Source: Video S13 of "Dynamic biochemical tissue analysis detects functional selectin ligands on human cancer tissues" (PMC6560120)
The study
The authors perfuse microspheres coated with a selectin or antibody ("DBTA probes") over sections of human tissue in a parallel plate flow chamber, to test for molecules that can bind selectins under flow. Adhesion counts include rolling, transient and firm contacts.

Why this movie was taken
It belongs to a survey of several cancer types. The tissue is a formalin-fixed, paraffin-embedded section of human ovarian endometrioid adenocarcinoma, treated before filming with sialidase, an enzyme that cleaves terminal sialic acids. It is paired with a movie of the same tumour type without sialidase. The probes are 10 µm polystyrene spheres coated with human P-selectin, seen as black circles, perfused at 500,000 probes/mL and 0.50 dyne/cm² wall shear stress. Single greyscale panel, inverted microscope, no fluorescent marker. Videos for counting were captured at 10 frames per second; the frame interval of this file, flow direction and scale are not stated.

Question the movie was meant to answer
How do P-selectin probes behave on this tissue under flow after sialidase treatment, and how many, if any, adhere?

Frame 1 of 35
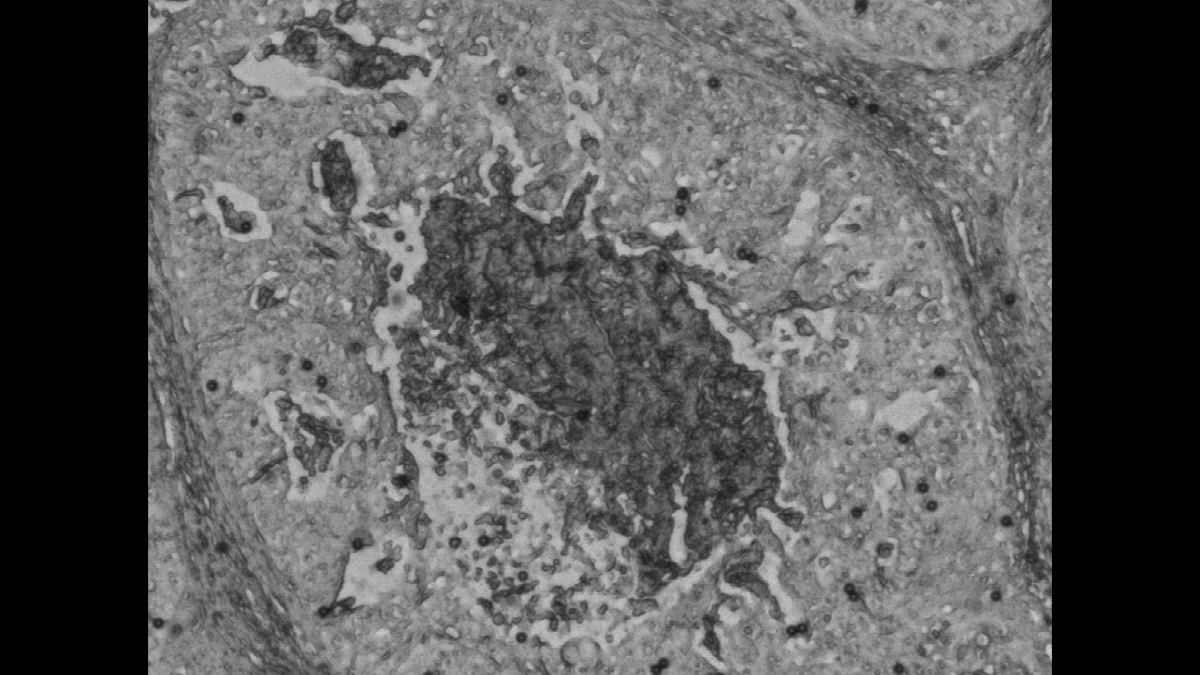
This tissue is a fixed, dead slice of ovarian endometrioid carcinoma, so what can act here is its surface chemistry: glycans and glycoproteins that survived embedding. A broad sheet of tumour epithelium, pierced by small gland-like spaces, is bounded by bands of fibrous stroma. It surrounds a large cavity holding a dense mass and loose, rounded cells or fragments, probably necrotic debris with some inflammatory cells.

In the body, P-selectin on activated platelets and endothelium catches passing cells through fast, calcium-dependent bonds, often to sialylated, fucosylated glycans such as sialyl Lewis x, as on PSGL-1. Tumour cells carrying such ligands may exploit this during spread. Here the geometry is reversed: P-selectin rides on the 10 µm spheres and the candidate ligands lie in the tissue. Sialidase should have removed accessible terminal sialic acids, so lost capture would point to sialylated ligands, whereas persistent capture could reflect sulfated glycans, known P-selectin ligands elsewhere, or incomplete digestion.

A few dozen probes, mostly single with some pairs or small clusters, already lie over epithelium, stroma and cavity alike, with no obvious preference for one compartment. One frame cannot separate bound probes from those drifting past or settled near the surface; only their movement will tell.

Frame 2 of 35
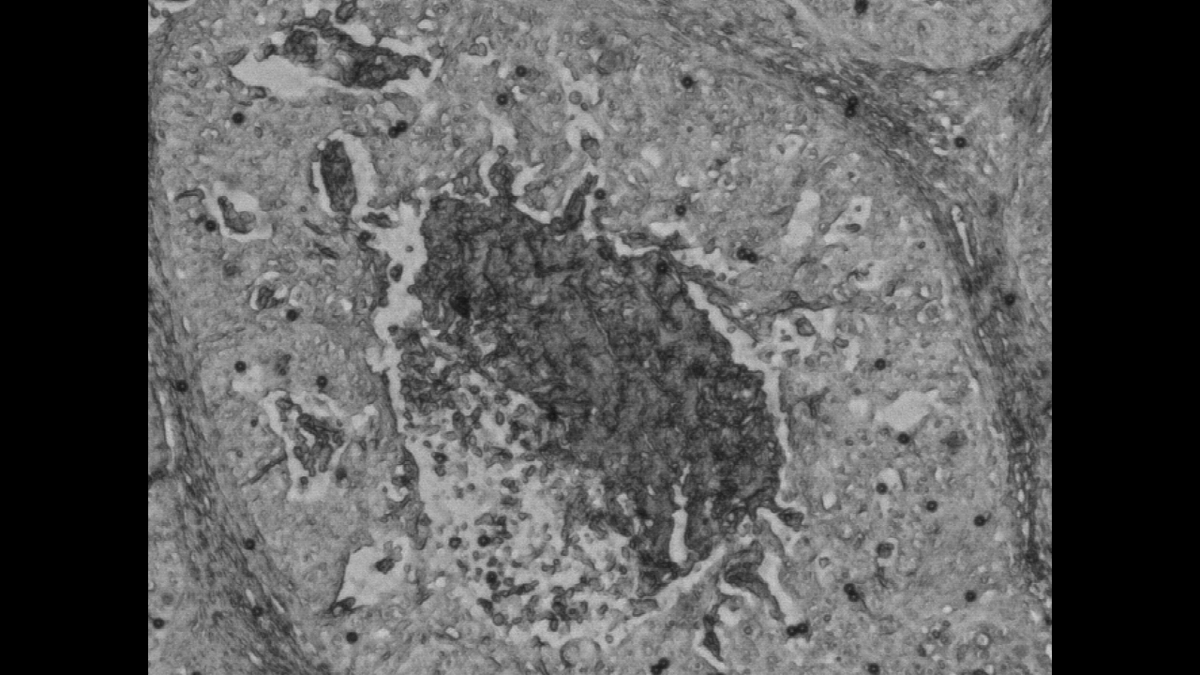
The probes now separate into two behaviours. Many are carried the same way by the flow, most by roughly two to three probe diameters: one crosses out of a small gland space onto neighbouring epithelium, and others slide over epithelium, stroma and the necrotic mass with similar steps. Such uniform travel across different tissues suggests these spheres are not held, though a single step cannot rule out fast rolling or brief contacts between frames. A few blurred spheres are probably higher in the chamber, out of reach of ligand.

About two dozen probes do not move, most of them singles and pairs on tumour epithelium, with a couple on stroma, while others pass nearby. Some sites therefore resist this shear even after sialidase. Sialidase-resistant ligands such as sulfated glycans, residual sialylated glycans, or nonspecific or physical trapping could explain this; the movie so far cannot distinguish them. No probe is clearly caught arresting or releasing in this interval.

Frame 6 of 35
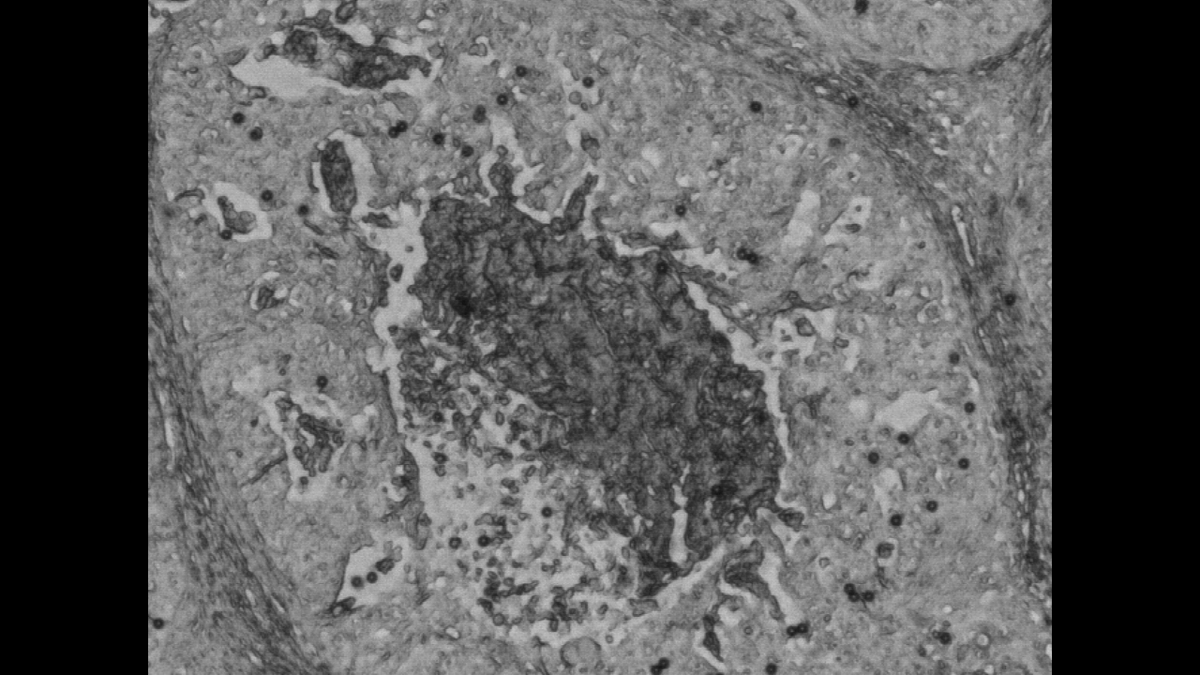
The tissue catches a passing P-selectin probe, the first arrest in the movie. In the epithelium between the cavity and the stromal band, a sphere that had been drifting about two and a half diameters per frame slows to less than half a diameter in the last step and stops beside a held single. Such abrupt braking close to the surface suggests bonds or sticking; only its persistence can show how strong the contact is.

About two dozen other spheres keep the same positions throughout, mostly singles and pairs on epithelium with at least two on stroma. None creeps forward, so they look firmly held rather than rolling.

The earlier impression of uniform travel needs correcting: some free probes advance about two to three diameters per frame, others about seven. One slower sphere crosses epithelium to the edge of a small gland space in nearly equal steps, without stop-and-go. The spread probably reflects height, since fluid moves faster away from the wall. The second sphere of the touching stromal pair was only passing: it entered and left the contact at the same pace. Most free probes cross this sialidase-treated tissue without obvious capture, but that needs the untreated comparison.

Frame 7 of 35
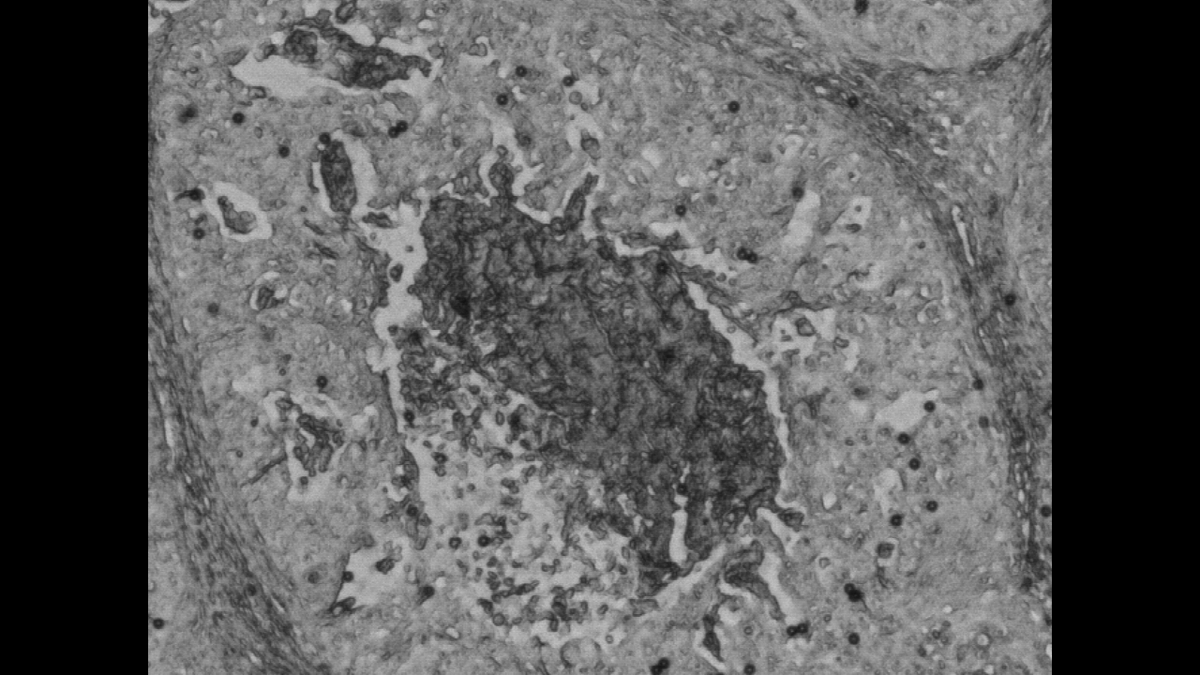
The tissue's firm contacts hold for another interval, while unbound P-selectin probes keep streaming past. The probe that stopped in the epithelium between cavity and stroma has not moved, so its arrest was more than a momentary brush. The slow sphere followed earlier to the rim of a small gland space has now left it, moving about two to three diameters onto the epithelium beyond. The rim therefore did not capture it, and its steady pace suits near-wall drift better than selectin bonds forming and breaking. Other slow probes over the epithelium take similar steps, and some clear about four diameters or more, consistent with spheres travelling at different heights.

The older held probes stay put, including the epithelial pair near the elongated gland space, a pair beside the necrotic mass and a single on stroma. A third sphere that had overlapped the pair beside the mass is gone. In the lower epithelium, a sphere that had reached a held pair now overlaps it without having slowed, so it too is probably passing. Surviving attachment still cannot separate sialidase-resistant ligands from nonspecific sticking.

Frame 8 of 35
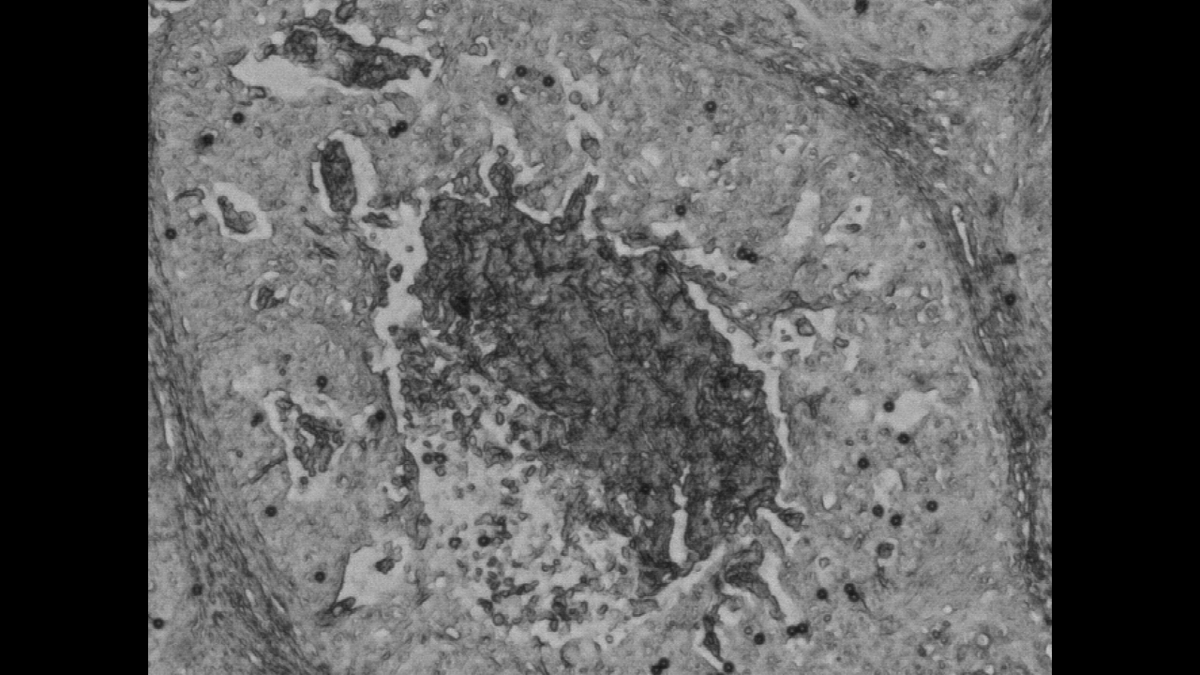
The tissue's held P-selectin probes do not give way over this interval, and the flow simply clears the unbound ones around them. Near the upper gland spaces, a single and a touching pair stay on the epithelium while a sphere at the tip of a neighbouring space leaves it. Both groups lie over similar tumour epithelium, so holding probably depends on scarce local sites or on how closely each sphere approaches the surface.

Another probe crosses from the edge of the debris-filled cavity onto epithelium in a step of about three diameters, showing no sign of capture at that border. Elsewhere, steps range from about two to five diameters, and probably eight for one sphere, again fitting different heights in the flow. The sphere that overlapped a stationary pair in the lower epithelium now lies downstream of it. Its steps of just over two diameters were the same before, during and after the contact, so it passed rather than detached. The recently arrested probe between cavity and stroma still holds. No rolling or new arrest is established.

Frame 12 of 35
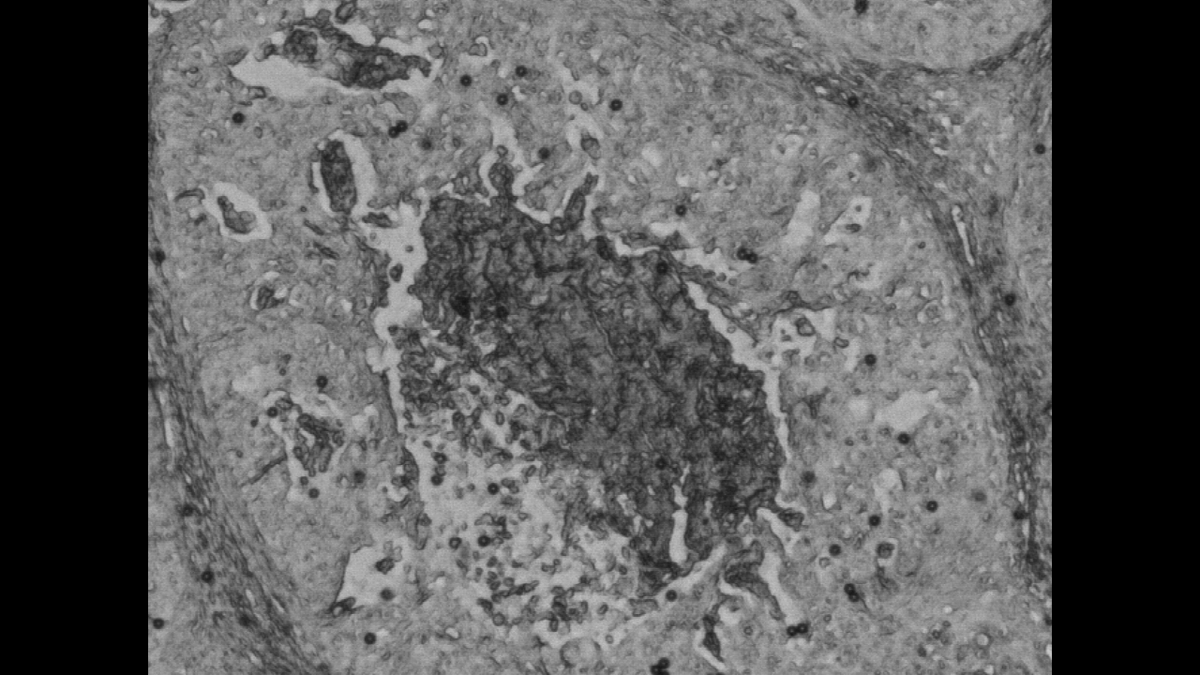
The tissue has let go of the P-selectin probe it caught in the opening frames. In the epithelium between the debris-filled cavity and the stromal band, that probe stayed put for six or seven frames, then reappeared about two diameters downstream. The slowest free probes cover about two diameters per frame, so it probably broke free near the start of the last step. A visible arrest, a stop and a release under unchanged flow make this a transient adhesion, as expected of a contact held by a few bonds that fail under load, although weak nonspecific contact could do the same. Later positions should show whether it drifts freely, rolls or stops again.

Two neighbouring singles and the pair below remain fixed under the same flow, so holding strength probably varies from site to site. Other passing probes cross this epithelium without clear arrest. Some contacts on sialidase-treated tissue are therefore reversible, but their ligand remains unidentified.

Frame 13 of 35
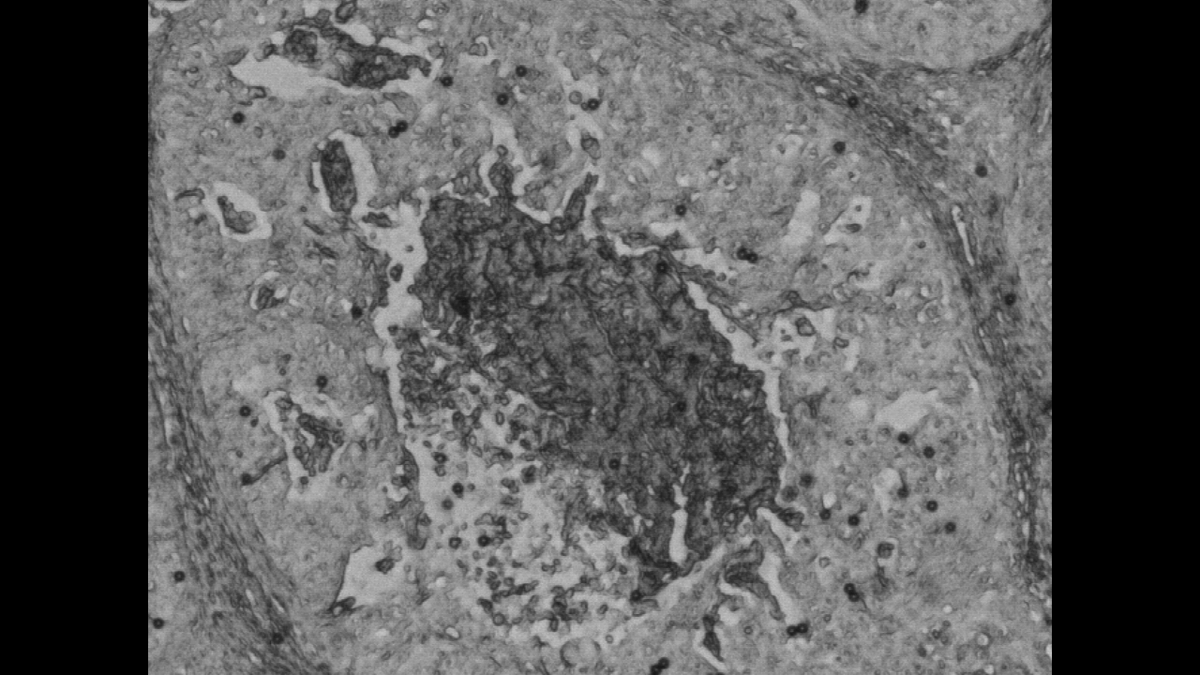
The likely release reported in the last note now looks real: the freed P-selectin probe, in the epithelium between the debris-filled cavity and stroma, has moved about two more diameters downstream without re-arresting. That matches the slowest free probes, so its bonds have probably failed and it is drifting close to the wall. One step cannot exclude rolling, but no braking is evident. The two singles and the pair near it still hold, which again points to contacts of unequal strength.

Beside the small gland space across the cavity, a single stays fixed on epithelium while another sphere leaves the gland rim, moving about two and a half diameters. Most trackable free probes shift roughly two to four diameters, and a few blurred ones may cover eight or more, if their matches are correct, as expected higher in the flow. No new arrest is established, and sialidase-resistant ligand and nonspecific sticking remain equally possible.

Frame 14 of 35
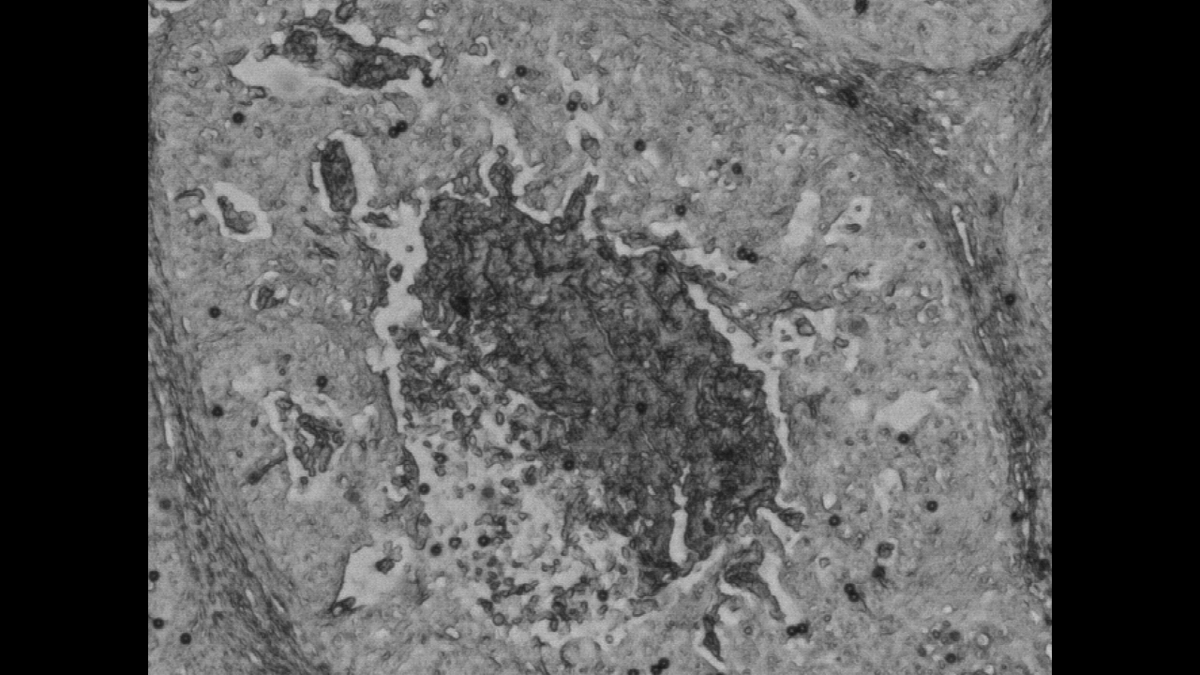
The tissue keeps its established contacts while offering no visible brake to most unbound P-selectin probes. Two spheres over the necrotic mass advance about three and four diameters, and two others cross the cell-rich debris below it by nearly three. If these matches are right, that material did not arrest them despite its rough, exposed surface. A single among the loose debris stays put, but trapping against fragments could hold it as readily as selectin bonds.

In the epithelium between the cavity and stroma, a slow sphere, probably the one released earlier, moves under two diameters further without stopping. Its repeated short steps suggest near-wall drift, though fast rolling cannot be excluded. The neighbouring singles and pair still hold, as do the pairs near the upper gland spaces. A few probes in new places cannot be matched to earlier positions, so their arrival does not count as capture, and no new firm arrest or further release is established.

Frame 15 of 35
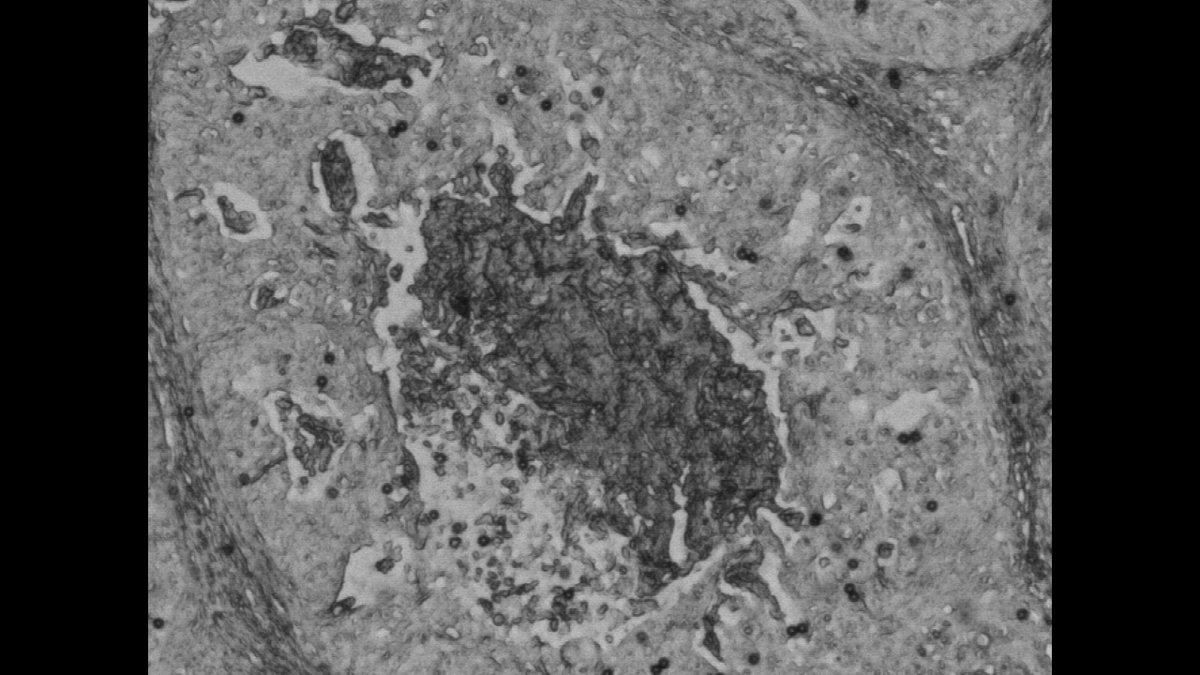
The tissue keeps its long-held P-selectin probes while the flow carries others across the debris-filled cavity without an obvious stop. Two spheres over the necrotic mass advance about four diameters, one of them into the loose debris, and another passes from the cavity's edge onto epithelium by over three. The dead material therefore stops none of these three, although a single among the fragments still holds.

In the epithelium between the cavity and stroma, the probe that was probably released earlier takes another step of nearly two diameters toward the cavity. Its repeated short steps continue to favour near-wall drift, though fast rolling remains possible. Nearby, a second sphere now touches the upstream side of a long-held single. It may be passing, physically blocked by its neighbour, or beginning to bind; only its persistence could suggest capture, and contact between probes would complicate attributing that to tissue ligand.

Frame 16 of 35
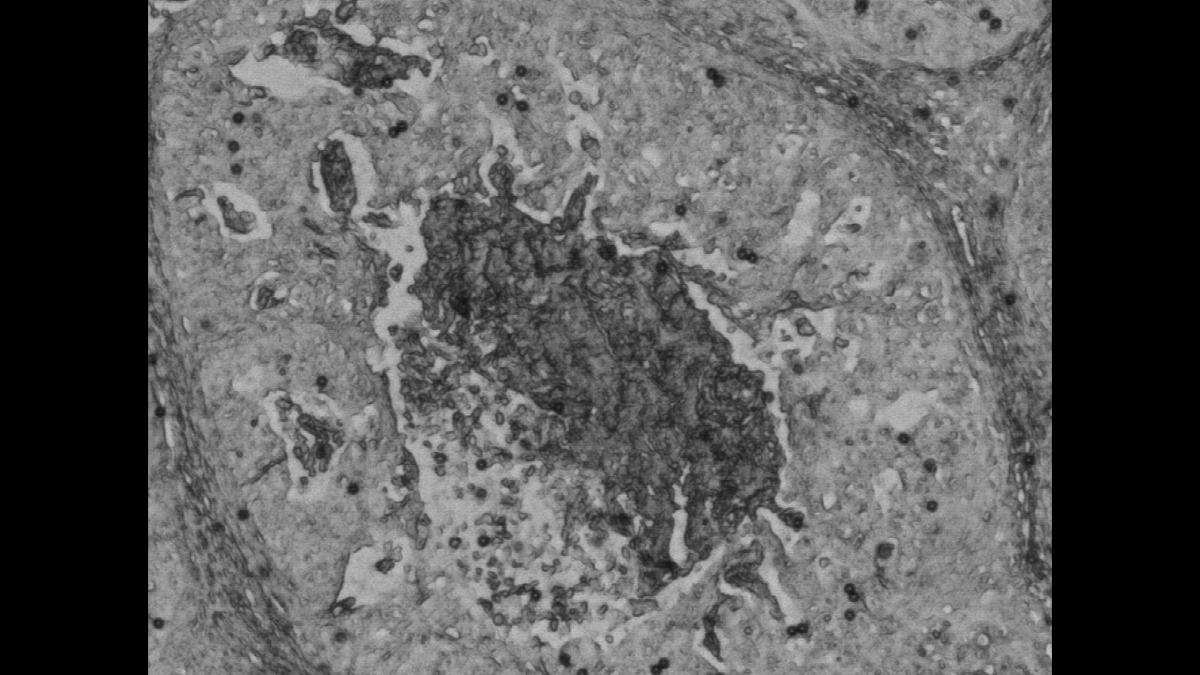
The tissue does not retain the P-selectin probe that had just touched the upstream side of a long-held single. That sphere is gone while the single stays on its epithelium, so this was a passing or very brief contact, not a new firm arrest. The held sphere also kept its grip, whether or not it was bumped.

The probe released earlier can still be followed. It moves just under two diameters to a tissue fragment at the cavity's margin, the fifth such step in a row. That pace is among the slowest here and suits a free sphere riding very close to the wall; fast rolling is not excluded, but it has not paused again.

Over the necrotic mass, one sphere advances about three and a half diameters to the border of the loose debris, and another appears to travel about as far into that debris. Neither shows the braking expected of rolling. A single at the mass's upper margin does stay, as do pairs and singles on epithelium and a few probes on stroma. Holding therefore remains a property of sparse sites, selectin-specific or not. Newly appearing spheres, including a touching pair near the upper stroma, need to persist before they suggest adhesion.

